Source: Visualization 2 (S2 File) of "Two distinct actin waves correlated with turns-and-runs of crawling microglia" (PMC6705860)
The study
The authors culture primary microglia from the cerebral cortex of newborn (postnatal day 1-2) rats, plate them sparsely on poly-D-lysine-coated coverslips, and use several imaging methods to study surface and actin dynamics in freely crawling cells.

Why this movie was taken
To look at the peripheral ruffles of one living, unlabelled, untreated microglial cell in quantitative detail. It is quantitative phase imaging by a synthetic aperture method (transmitted 632 nm laser light, 100X oil objective; 40 illumination angles combined into each image over 200 ms). There is no fluorescent marker: colour is the height of the cell's upper surface above the substrate, calculated from phase delay, on a 0-10 µm scale (blue low, red high). The paper calls the tall central part the core area and says its height is beyond the range of its ruffle height measurement. Single panel. The printed clock runs from 0.0 to 24.0 s over 121 frames, about 0.2 s apart. Scale bar probably 10 µm (given for the matching figure panel, not stated for the movie).

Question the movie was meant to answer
How does the height and shape of the cell's periphery change over seconds, and where?

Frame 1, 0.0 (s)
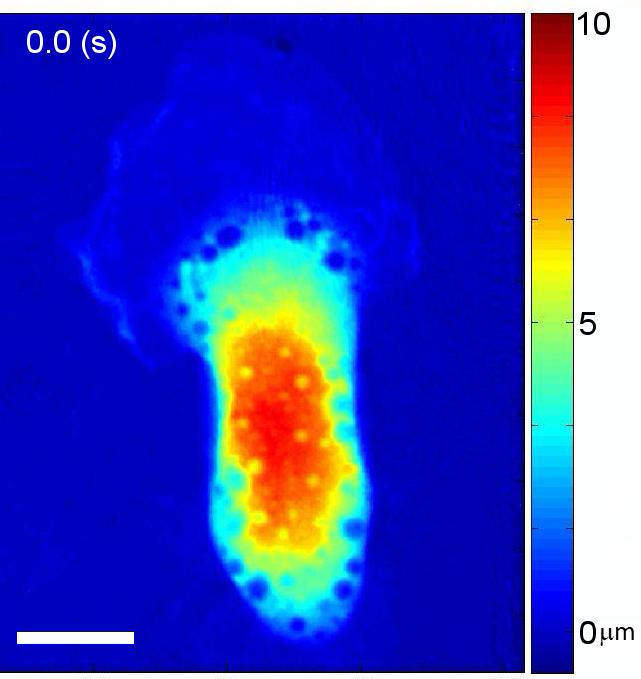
This microglial cell, a brain-resident macrophage, is spread in a polarized, crawling shape: a thin, fan-shaped lamella reaches out from one end of a thick, elongated body. In crawling macrophages generally, branched actin polymerizes beneath the membrane at the front, pushing out a lamellipodium; where the sheet is poorly anchored, it lifts and folds into ruffles, which can sweep rearward or close around fluid (macropinocytosis). Actin is unlabelled here, so the movie tests only the outcome, how the height of the margin changes over seconds.

At the start the lamella is barely above the substrate, nominally 0.3-0.4 µm. Its margin carries narrow raised ridges, clearest along one flank, where they reach about 1.4 µm, and fainter on the opposite side; these are probably ruffles already standing up. The core rises steeply behind it to a nominal 7-8.4 µm, probably housing the nucleus and most organelles, and tapers to a rounded rear. Many round spots of low apparent height crowd the lamella-body junction and the body's edges. Because height is inferred from phase, these are probably watery vacuoles of low refractive index, perhaps macropinosomes or endolysosomes, rather than pits in the surface. The lamella suggests which way the cell faces, but one frame cannot show whether it is advancing.

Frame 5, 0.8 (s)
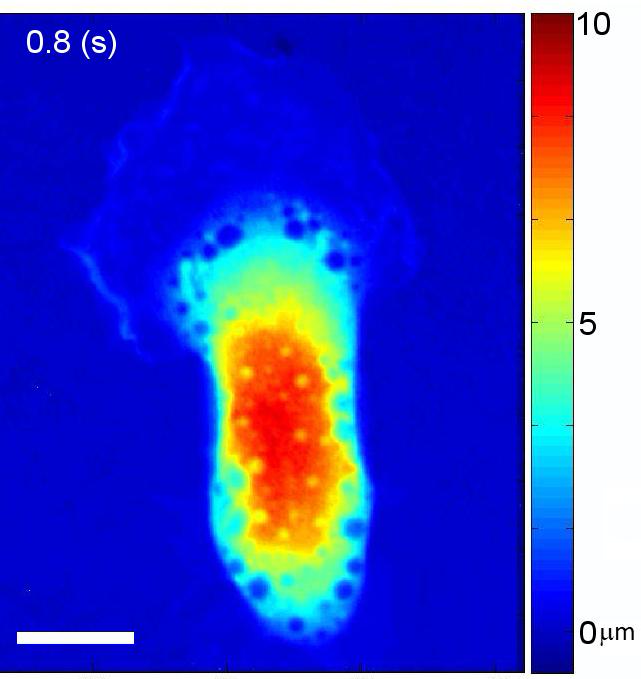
The microglial cell is reshaping its lamella margin within a second while its body stays still. A narrow ridge becomes distinct along the front shoulder of the fan, where the edge was nearly flat, and strengthens step by step up to 0.8 s. The ridge on the same flank nearer the body now extends further toward the lamella's corner, and the opposite margin is more sharply outlined. These rises remain low, roughly 1 µm or less above the sheet.

Local, graded change like this suggests that stretches of margin are lifting or folding into ruffles semi-independently. Actin assembly in other cells typically extends an edge by only about 0.1-0.2 µm per second, so bending of existing, poorly anchored membrane probably contributes as well as new polymer; the movie cannot separate them.

The core and its vacuoles hold their positions, so whole-cell movement does not explain the new ridges. The lamella shows no clear net advance: this is ruffling, not yet measurable crawling.

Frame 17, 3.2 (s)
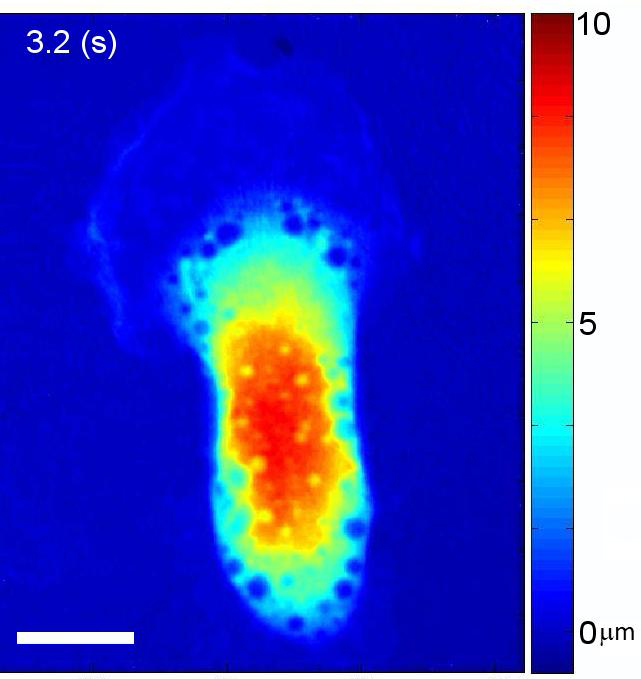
The microglial cell is folding in the corner of its lamella. On the flank with the strongest ridge, the crest at the corner moves steadily inward by about 2 µm in 2.4 s if the bar is 10 µm, while its end nearer the body barely shifts. By 3.2 s a low sheet 2-3 µm wide lies outside the moving crest, with its edge mostly where the margin was before, so the membrane there has largely stayed spread while a fold moves in over it; only the very tip draws back, by about 1 µm. The ridge also extends up the shoulder as a smoother arc, and the ridge farther forward and the opposite margin weaken, so ruffles are rising and relaxing locally.

Nearly 1 µm/s is much faster than actin retrograde flow in fibroblast lamellipodia, about 0.05 µm/s (PMC5299216). The lifted sheet is therefore probably bending inward over a better-attached base, perhaps driven by membrane tension or cortical contraction. Nothing here shows a ruffle closing around fluid.

The body stays in place, but at 2.2 s a second low-index spot appears within one 0.2 s step about 1 µm from a vacuole over the core, making a close pair. It is probably another vacuole arriving or shifting in depth; fission and fusion are not shown.

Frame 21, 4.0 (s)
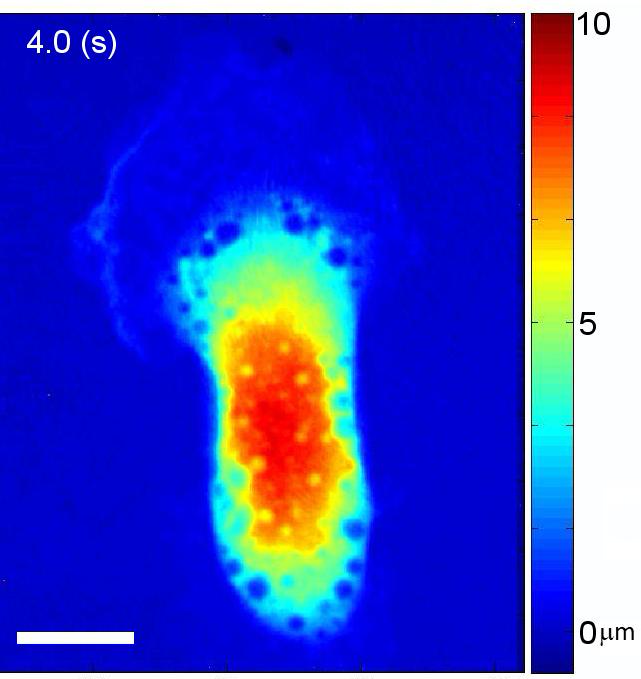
The microglial cell is raising its lamella ruffle along the shoulder while carrying its corner inward. Between 3.2 and 4.0 s the shoulder ridge grows from nominally 0.5 to 0.9 µm but stays nearly in place, whereas toward the corner the crest moves a further 0.4-0.8 µm inward, if the bar is 10 µm. The ridge becomes thinner, sharper and kinked where these two stretches meet. The low sheet persists outside the kink, as expected if a lifted fold sweeps rearward over an attached base, although fresh protrusion outside it would look similar.

The end of the ridge nearer the body barely moves, so the fold is probably pivoting where adhesion or cortical tension differs along the margin. The opposite margin becomes harder to see, but a shifting background makes real flattening uncertain. The core and its larger vacuoles stay in place, so this remains local remodelling of the margin, without visible translocation of the body.

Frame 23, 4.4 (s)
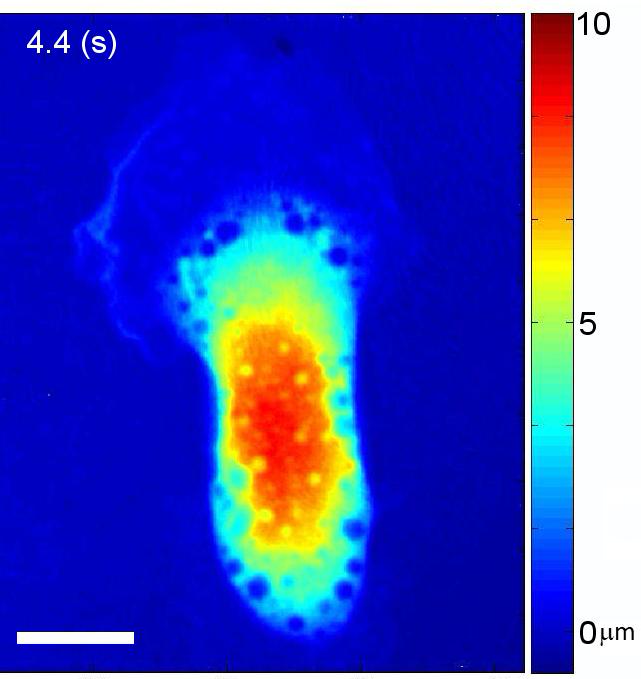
The microglial cell is raising a second edge outside its folded ridge, so the kinked corner of the lamella is becoming a small flap with relief on two sides. The low sheet left beyond the kink at 4.0 s gains a sharper, higher outer rim, which meets the existing ridge at a bright junction. Between the two lies a low strip about 2 µm wide, if the bar is 10 µm. This supports the view that membrane is still spread outside the fold. The new rim is probably the sheet's free edge curling up, or fresh protrusion there; 0.4 s cannot separate them. Paired ridges can precede a macropinocytic cup, but no closure is visible.

Nearer the body, the ridge thins and hooks inward, so its base is not entirely fixed.

The opposite margin reappears and the core reads slightly lower as the background drops, so neither need be a real height change. The body and vacuoles stay in place.

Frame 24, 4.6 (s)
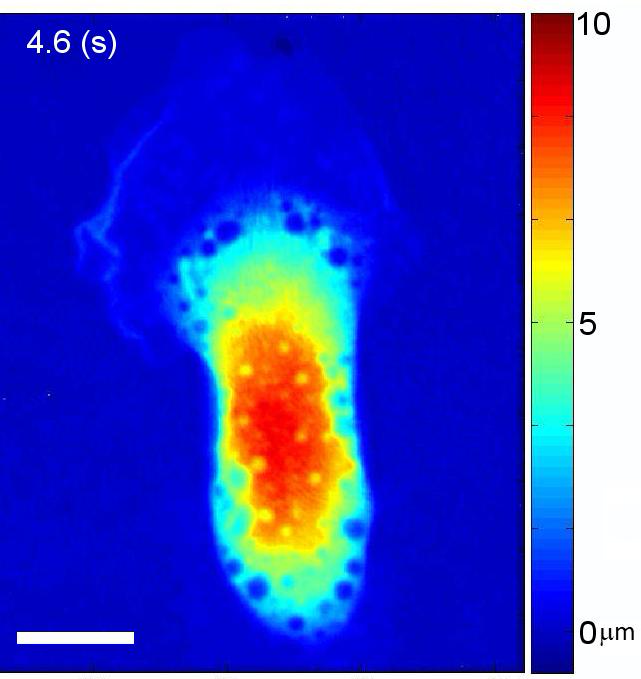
The microglial cell keeps its folded lamella corner open as a two-sided flap, with little net movement in 0.2 s. The outer rim and inner ridge still meet at the corner and remain separated by a low strip. The rim is slightly crisper and can be followed a little further toward the body. Its persistence makes a one-frame fluctuation less likely, and suggests that the flap's free edge is held up, probably by cortical actin and membrane stiffness. The two ridges have not visibly converged, so there is still no sign of a macropinocytic cup closing.

The front part of the opposite margin stands out more clearly, perhaps as a low ruffle. However, the core and the cell-free background also read slightly higher, reversing the drop at 4.4 s. A shared baseline shift could therefore explain much of this, and it supports treating that earlier core change as measurement drift. The body outline and larger vacuoles hold their positions, so the body shows no measurable crawling or swelling. Over the core, the second low-index spot that paired with a vacuole at 2.2 s has faded out, leaving the original one where it was: probably a small vacuole passing through or moving in depth, since no larger merged vacuole replaces the pair.

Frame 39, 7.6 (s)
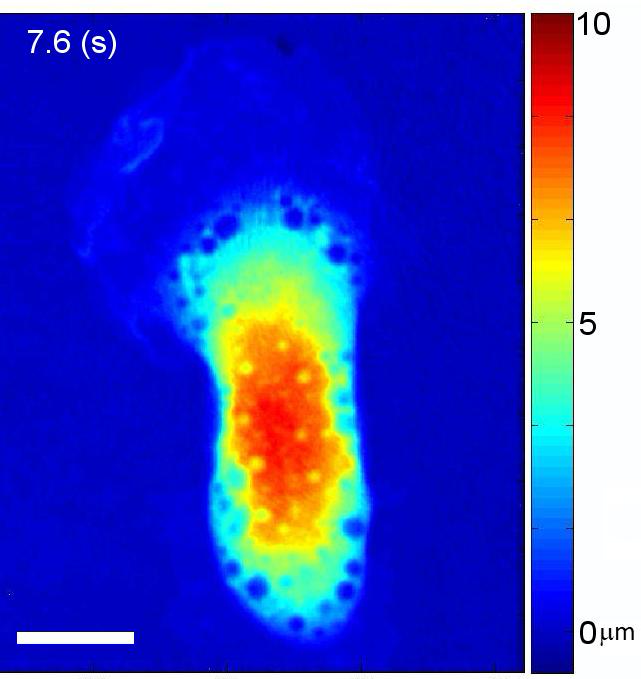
The microglial cell is dismantling the flap at its lamella corner and gathering the remaining relief into a small, curled ruffle at the shoulder. The inner ridge straightens by about 5.8 s, but the corner keeps two limbs until about 6.2 s; by 6.6 s it has largely flattened, leaving a faint rim. The shoulder segment stays in nearly the same place, so the fold has stopped sweeping inward and is shortening instead.

Outside this segment the sheet bulges from about 5.4 s, its rim rising into a low arc by 6.0-6.4 s, while the flap still stands. By 7.6 s arc and hooked ridge nearly enclose an area about 4 µm across, if the bar is 10 µm. The sheet here has probably protruded or unfolded outward, then curled up. That geometry resembles an open macropinocytic cup, but crossing folds would look similar and no closure is visible.

The opposite margin's ridge, distinct at 5.2-6.0 s, also fades. The body barely moves, so ruffles rise and collapse within seconds without visible crawling.

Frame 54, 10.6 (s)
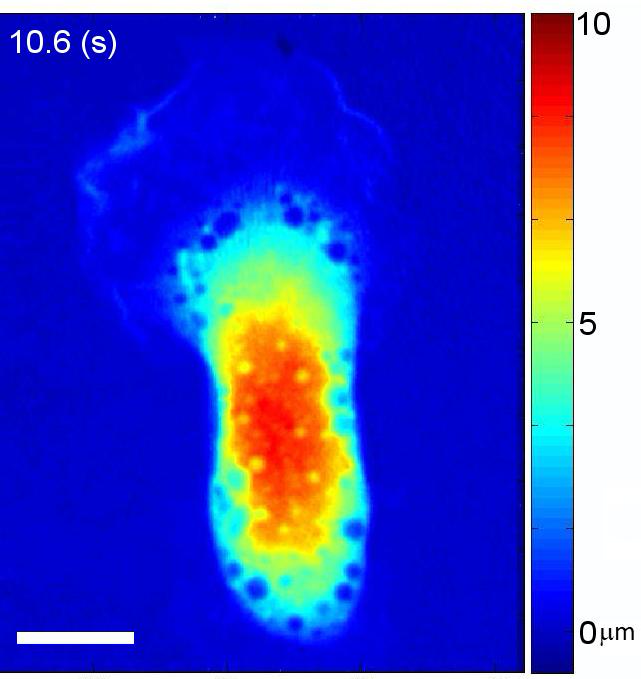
The microglial cell closes its open shoulder ruffle into a ring, collapses the ring, and then spreads that relief along the margin. From about 8.2 s the hooked fold encloses a low centre and joins a new ridge running along the front margin; the ring shrinks but stays hollow until about 9.4 s. Between 9.6 and 10.0 s its centre fills, leaving a compact patch nominally up to 1.7 µm high. The enclosing folds have probably come together. This is cup-like, but no discrete low-index vesicle is left behind, so sealing is not shown; in macrophages elsewhere, closed-looking cups can fall back into the surface when PI3-kinase is blocked (PMC8355319). By 10.6 s the patch is drawn out into a band that joins the ridge farther down the flank at a pointed corner, as if the two folds now share one lifted edge.

Between 10.0 and 10.6 s, the opposite margin also raises a thin, notched ridge roughly 10 µm long, if the bar is 10 µm. The background barely changes, so this is a real local change: probably a weakly attached edge lifting, perhaps with some protrusion. Meanwhile the body and its larger vacuoles hardly move, so the two margins are remodelling without visible crawling.

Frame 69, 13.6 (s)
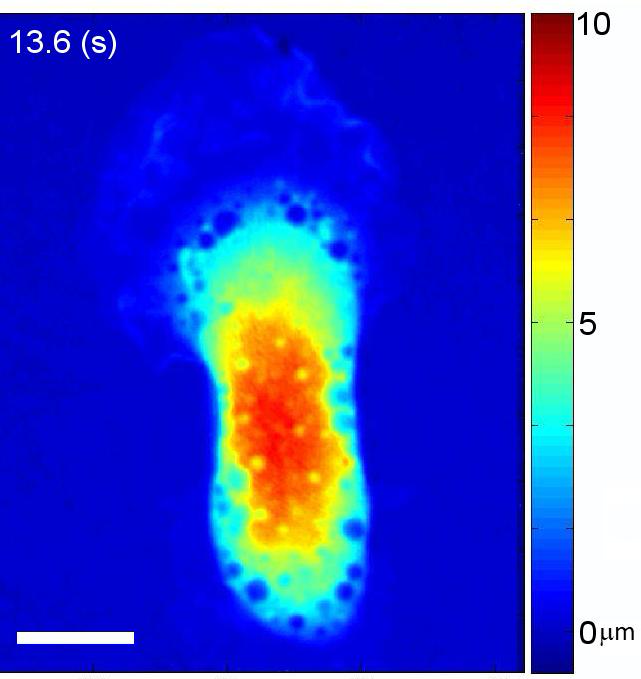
The microglial cell now sweeps ruffles inward from both margins of its lamella, and the older fold shortens and lowers as it travels. By 11.2 s the shoulder and flank folds form one continuous ridge, nominally 1.7 µm high, supporting the shared lifted edge proposed at 10.6 s. That ridge then moves toward the lamella's interior, by roughly 1.5-2 µm at its forward end if the bar is 10 µm, while its flank end dissolves. By 13.2-13.6 s a short streak remains, less than half as extensive but still about 0.7-0.9 µm above the sheet, with low sheet spread outside it. The fold has therefore partly subsided, rather than the whole edge retracting. No low-index vesicle appears in its wake.

The opposite margin follows with a delay: its ridge strengthens until about 12.6 s, then its forward part buckles and shifts about 1.5-2 µm inward, most of it between 13.0 and 13.4 s. This speed favours bending of lifted membrane over retrograde actin flow alone. The body stays in place, so the two margins appear to cycle out of step without visible crawling.

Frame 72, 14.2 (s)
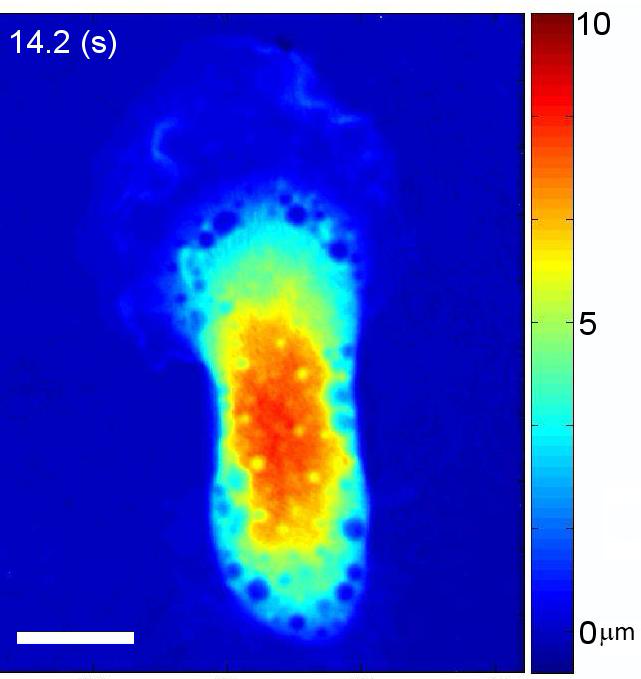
The microglial cell is raising its shortened flank fold again. The streak sharpens from 13.8 s and by 14.2 s is a curved ridge about 4 µm long, if the bar is 10 µm, with its hollow side facing the lamella's interior; its crest has climbed back to nominally 1.5 µm from about 1.1 µm at 13.2 s. It has barely moved, so the inward sweep has paused here. Membrane is probably rebuckling along a weakened fold, with actin and cortical tension setting where it bends. The curve could suit a cup, but no closing rim or vesicle appears.

On the opposite margin, the forward ridge becomes crisper and ends at a kink, while the relief nearer the body flattens. Neighbouring stretches therefore still rise and relax separately.

The core reads slightly lower, but so does the cell-free background, so thinning is not shown. The body and larger vacuoles stay put.

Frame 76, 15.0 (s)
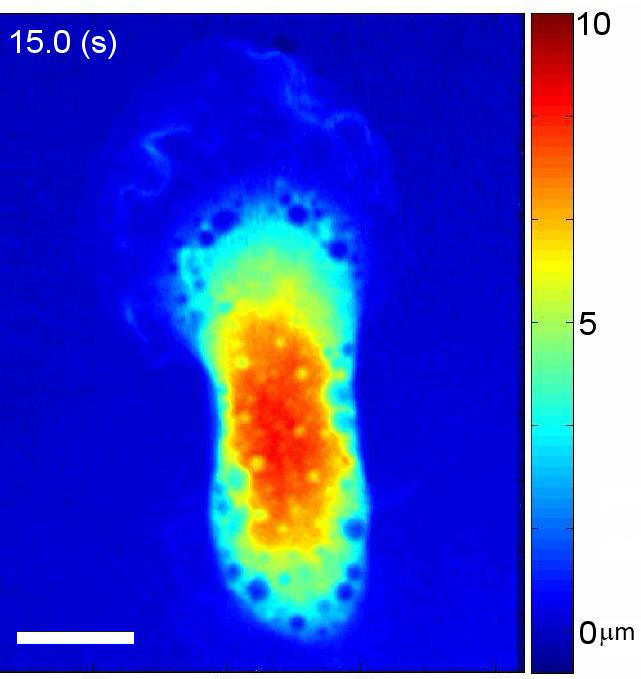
The microglial cell is extending its rebuckled fold in both directions, so wrinkling now involves a much longer stretch of the strong flank. The short curved ridge of 14.2 s gains an arm running across the lamella toward its midline and a tail hooking outward and bodyward. Both grow over successive moments, giving an S-shaped crest roughly 10 µm long by 15.0 s, if the bar is 10 µm. Lengthening this fast probably reflects buckling spreading through slack, poorly anchored sheet, with actin supporting the crest rather than building it anew. Its opposing curves fit a crumpled sheet better than a single macropinocytic cup.

On the opposite margin, the forward ridge broadens and bends inward by about 1 µm, while the kink behind it rounds into an arch reaching bodyward. A shorter ridge also sharpens on the strong flank beside the body.

The core reads higher, but so does cell-free background, so thickening is not shown. The body and larger vacuoles stay in place.

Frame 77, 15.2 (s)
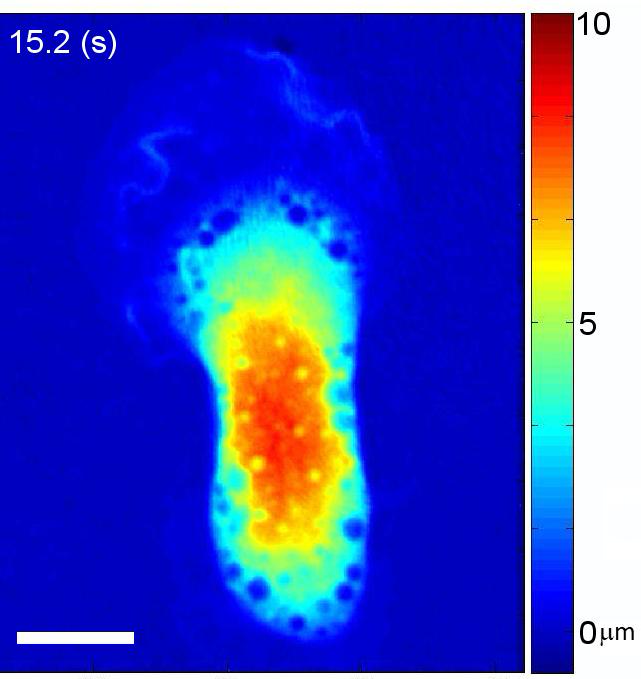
The microglial cell holds its S-shaped fold together while bending it slightly, so the wrinkle of 15.0 s is a coherent structure rather than a one-frame fluctuation. Its outward-pointing bend shifts toward the margin by perhaps 0.5 µm, if the bar is 10 µm, and the hook in its tail becomes more sharply rounded. The crest has not clearly lengthened further. Cortical actin and membrane stiffness probably hold this shape while slack sheet redistributes along it, and no rim is closing into a cup.

On the opposite margin, the front ridge is crisper and more continuous, and the bodyward arch is slightly narrower and more angular, as if the lifted edge is still buckling.

The core and the cell-free area beside the body both read lower, so core thinning is not shown. A faint, thin extension from that side of the body nearly disappears with the same drop, so retraction is not shown either. The body outline and vacuoles stay in place.

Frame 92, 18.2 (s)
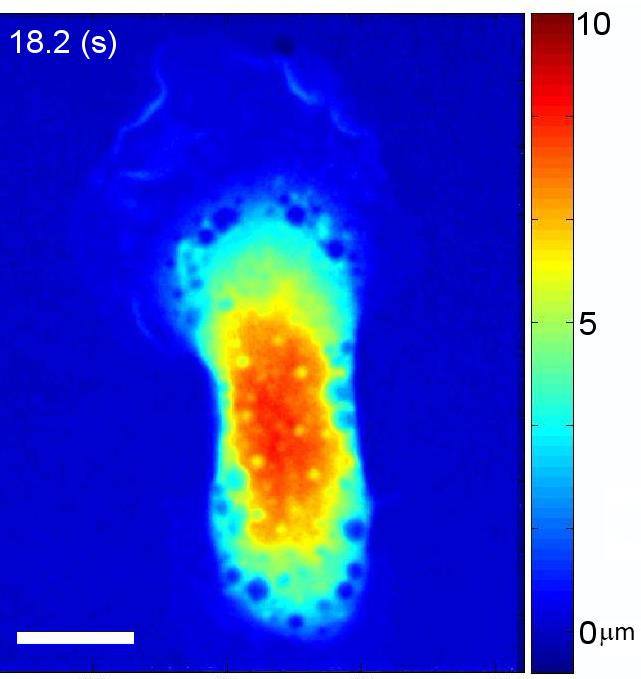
The microglial cell replaces its S-shaped fold with a new ruffle nearer the margin, instead of carrying one wrinkle steadily inward. The fold's tail straightens and weakens, but lasts until about 17.2 s. At 17.0 s a faint ridge rises separately outside it, toward the front shoulder, while the old crest still stands near full height. The new ridge then strengthens as the old fold fades to a short streak by 17.8 s, reaching roughly 8 µm long by 18.2 s, if the bar is 10 µm. Their overlap argues against the old crest simply sliding outward. Slack membrane freed by the collapsing fold has probably rebuckled nearer the margin, perhaps helped by new actin assembly there. No vesicle remains where the fold stood, so uptake is not shown.

The opposite margin's ridge is continuous at 15.6-16.2 s. Its bodyward side flattens by 17.4 s and stands again by 17.8 s, briefly rejoining the forward part before a gap separates them at 18.0-18.2 s. Stretches of margin therefore still rise and relax separately. The body and larger vacuoles barely move.

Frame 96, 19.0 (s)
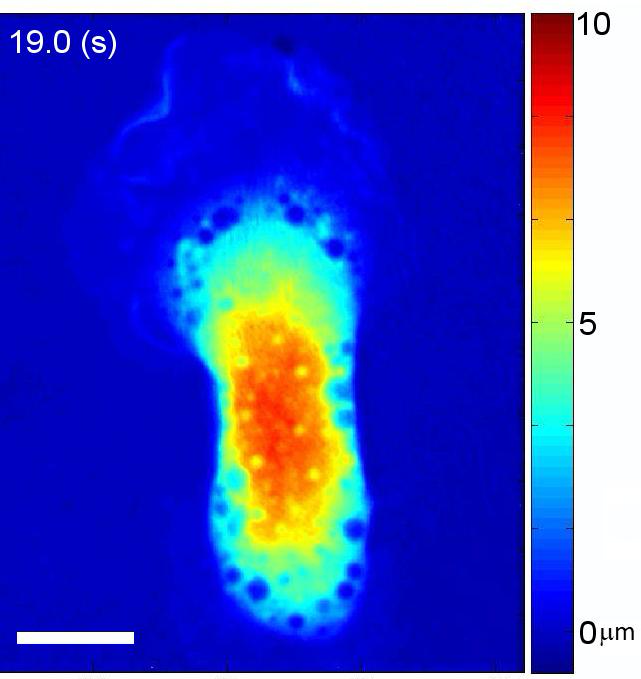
The microglial cell is consolidating its new shoulder ruffle while letting the opposite margin relax. On the strong flank, the ridge becomes more continuous and angular and extends toward the front of the lamella, reaching roughly 12 µm by 19.0 s if the bar is 10 µm. Its forward half shifts inward by only about 0.5 µm while the bodyward end stays nearly in place, so the fold is mainly lengthening, with a slight pivot. Slack membrane probably joins an actin-supported crest along the margin. The short ridge behind it nearly flattens, perhaps as tension redistributes through the sheet, though the link is a guess.

On the opposite margin, the forward segment shortens and the bodyward one sinks to a faint trace, so its recent re-rise was brief. Beside the body on the strong flank, a low ridge lengthens into a shallow arc curving toward the body edge; it could be a lifted rim, but no closure is visible.

The body and larger vacuoles stay put. Fluctuations in core height follow the background, so swelling or thinning is not shown.

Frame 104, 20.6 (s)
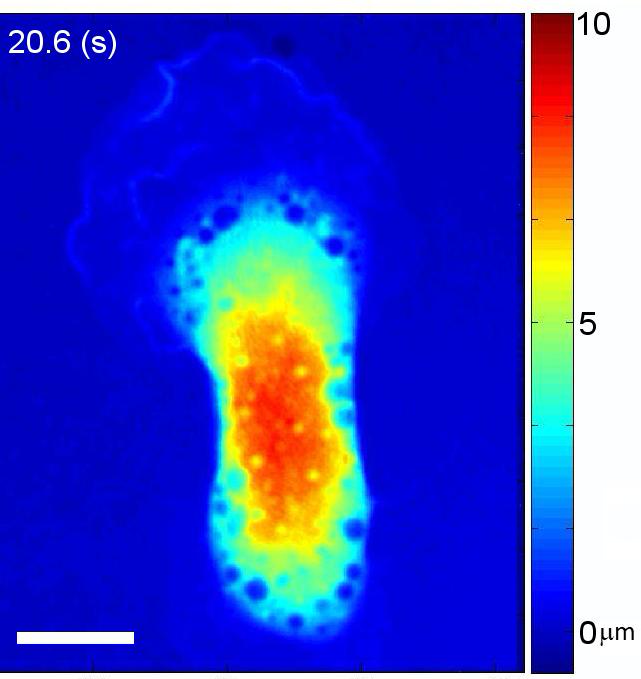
The microglial cell is shifting its relief from one dominant shoulder fold to thin lifted rims around much of the lamella. On the strong flank, the ridge loses its bodyward half and shortens from roughly 12 to 5 µm, if the bar is 10 µm, while its forward end bends outward toward a faint rim at the front. The opposite margin, relaxing at 19.0 s, rises again from about 19.8 s into a scalloped crest more than 10 µm long.

By 20.4-20.6 s, a low, wavy rim also outlines the strong flank's outer edge, close to where the sheet already ended, and a hooked ridge stands well inside it. Free edges are therefore probably curling up as slack membrane redistributes, with no need for much new protrusion. The hook could be a fresh buckle; no cup closes.

The background rises late, but cannot produce such narrow crests. It does explain the higher core reading. The body stays in place.

